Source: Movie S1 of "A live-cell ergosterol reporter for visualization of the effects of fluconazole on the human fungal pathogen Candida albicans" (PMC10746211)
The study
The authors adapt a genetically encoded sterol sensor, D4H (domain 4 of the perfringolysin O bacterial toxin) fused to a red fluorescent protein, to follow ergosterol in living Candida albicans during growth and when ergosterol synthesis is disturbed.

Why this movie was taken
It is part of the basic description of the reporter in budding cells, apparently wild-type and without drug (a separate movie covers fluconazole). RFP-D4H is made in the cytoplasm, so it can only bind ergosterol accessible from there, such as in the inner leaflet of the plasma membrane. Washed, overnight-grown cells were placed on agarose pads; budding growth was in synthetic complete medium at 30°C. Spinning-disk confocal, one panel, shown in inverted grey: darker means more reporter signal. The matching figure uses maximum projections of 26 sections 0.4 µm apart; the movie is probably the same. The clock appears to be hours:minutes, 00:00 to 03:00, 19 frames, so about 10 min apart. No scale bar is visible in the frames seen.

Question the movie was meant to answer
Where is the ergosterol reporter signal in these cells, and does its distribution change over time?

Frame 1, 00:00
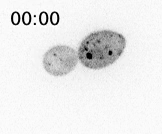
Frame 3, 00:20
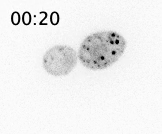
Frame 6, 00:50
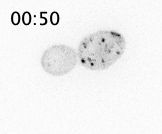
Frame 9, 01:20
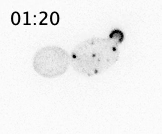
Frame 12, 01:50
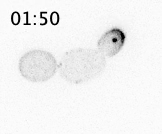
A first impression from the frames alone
Bright bodies follow one lineage and do not visibly re-form elsewhere, unlike generic endosomes. Seen: only the larger starting cell has intense bodies. By 01:50 she has only faint puncta, and her first daughter carries the bright bodies, a single one from 02:30 to 03:00. The emptied mother and the smaller cell both build new buds without regaining a comparable body. Established: every growing yeast cell has endosomes and vacuoles, and in S. cerevisiae many protein aggregates stay in the mother. Inference: a body that is lost from the mother, kept by the daughter and not rebuilt elsewhere looks more like an inherited leftover from stationary phase (a specialised sterol store, or a sensor-rich condensate) than a standard endosome labelled at steady state. Apparent passage into the bud would also be the reverse of mother-retained aggregates. Lower sensor levels in the smaller cell and the emptied mother could instead hide the same compartments.

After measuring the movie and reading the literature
Bright sterol-sensor bodies: one lineage, but no rule
In this movie one yeast cell of two has bright sterol-sensor bodies, loses them as it buds, and its first daughter ends with a single one, but another cell in the paper's figure keeps its spots in the mother and another movie shows spots returning during growth, so inheritance of a leftover body is not supported as a rule.

What cannot be tested comes first: nothing here follows one body continuously, marks its compartment, or controls for sensor clumping. The cause is therefore open; the observation is not.

Candida albicans cells from overnight culture can carry bright spots of an ergosterol sensor. In Movie S1 one of two starting cells has strong bodies. It shows 7-14 foci per frame in the first 70 min (including its nascent bud from about 00:50), one at 01:40 and none above threshold at 01:50; its neighbour never has more than two weak ones. At equal diffuse signal (54 and 52) the neighbour has no strong focus and the larger cell five, so low sensor does not hide them. Neither the neighbour nor the emptied mother regains a comparable body by 03:00, although faint puncta return in the mother. To this extent the reader was right.

The inherited-leftover reading is not supported. A body near the neck at 01:20-01:30 and one just inside the bud at 01:40 suggest transfer, but at ten-minute spacing identity is inferred. The daughter holds two bodies at 02:00-02:20, one on her cap, then a single brighter one; fusion or uptake from the cap would fit too.

Of two mothers that can test the rule, one fits. The other, in Figure 1A rows 1-2, keeps puncta until 2:50, while her daughter shows no round internal body. In Movie S3's untreated cells no focus passes threshold at 01:45; foci return from 03:00, and at 06:00 strong ones away from growth sites are in about two of nine cells, both older. In Movie S2 foci vanish for five frames, then reappear. These weaken "not rebuilt", with limits: S3 jumps in brightness and area at 03:00, S2 filaments leave the crop, and the later foci are smaller and may differ in kind. Movie S4 cannot test it.

Most of this is in the source paper: puncta occur in stationary or poorly growing cells, decline at bud emergence, partly overlap Abp1, and do not overlap Snf7 or lipid droplets. I could not see the Fig S1 images. This cell is itself printed in Figure 1A. The nearest other paper, in fission yeast, shows reversible sensor movement to internal compartments.

What is left is small: one daughter acquiring one body, shown but not discussed by the authors. Faster imaging with endosome markers and a non-binding sensor would settle what it is.

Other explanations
1. Inherited stationary-phase relic, about 7%. For: absence from the smaller cell at matched sensor level; neck-then-bud sequence in frames 9-11; no rebuilding in S1. Against: 1 of 2 testable mothers fits and 1 of 2 does not (S1; Fig 1A rows 1-2); daughter has two bodies, then one brighter one; foci return in S3.
2. Standard Snf7-positive endosome, about 8%: the paper reports no co-localization with Snf7 or BODIPY, images unseen by me. Early, recycling or secretory compartments untested.
3. Sensor condensate or aggregate, about 10%: no non-binding control. Fluconazole foci fall together with diffuse sensor, so that does not separate them.
4. Other or undecidable, about 5%.
A question within the main explanation: the final daughter body may be taken up from her cap (the bright cap body of frames 13-15 is gone when the internal body is bright at frame 16) or be a fusion of both. The earlier neck bodies favour transfer. Not decided.
Rejected: low sensor hiding bodies. Bleaching or focus may explain diffuse decline, not bodies present in one cell and absent beside it.

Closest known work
Nearest: PMC10746211 (source, opened): same puncta, same cell, same loss at budding, same negative Snf7 result. Left over: the single-cell daughter body and the matched-level comparison.
PMC7265315 (opened, passages): S. pombe D4H moves reversibly to Syb1-positive internal compartments on Arp2/3 inhibition; dots in 20.8% of untreated cells, 32.6% of those dots with Syb1. Differs: species, drug, no lineage.
PMC9797089 (opened, passages): same sensor; internal puncta in 1% of wild-type and 96% of drs2 C. albicans cells. Differs: mutants, filaments. The 1% fits puncta being uncommon in well-growing wild-type cells.
PMC2440520 (opened, passages): S. cerevisiae actin bodies of quiescence vanish within minutes of re-feeding. A lead only.
PMC8627559 (opened, passages): vacuoles and other organelles enter small buds; endosomes were not among the five followed.
PMC6723945 (abstract only, not opened): eisosomes as ergosterol-rich domains.

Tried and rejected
Low sensor hiding bodies: rejected at matched level. Splicing in S1: none. One unchanging daughter particle: not supported. Automatic focus counts alone: not used, since they also pick up bud tips, septa and neighbouring buds. S3 frame 13 as sole proof of new bodies: rejected, because of the jump. Fluconazole panel as a binding control: rejected. My earlier wording that young S3 cells lack foci was too wide: the bright growing cell at the bottom of the chain carries foci >500 at its rim; it is narrowed to the two top cells.

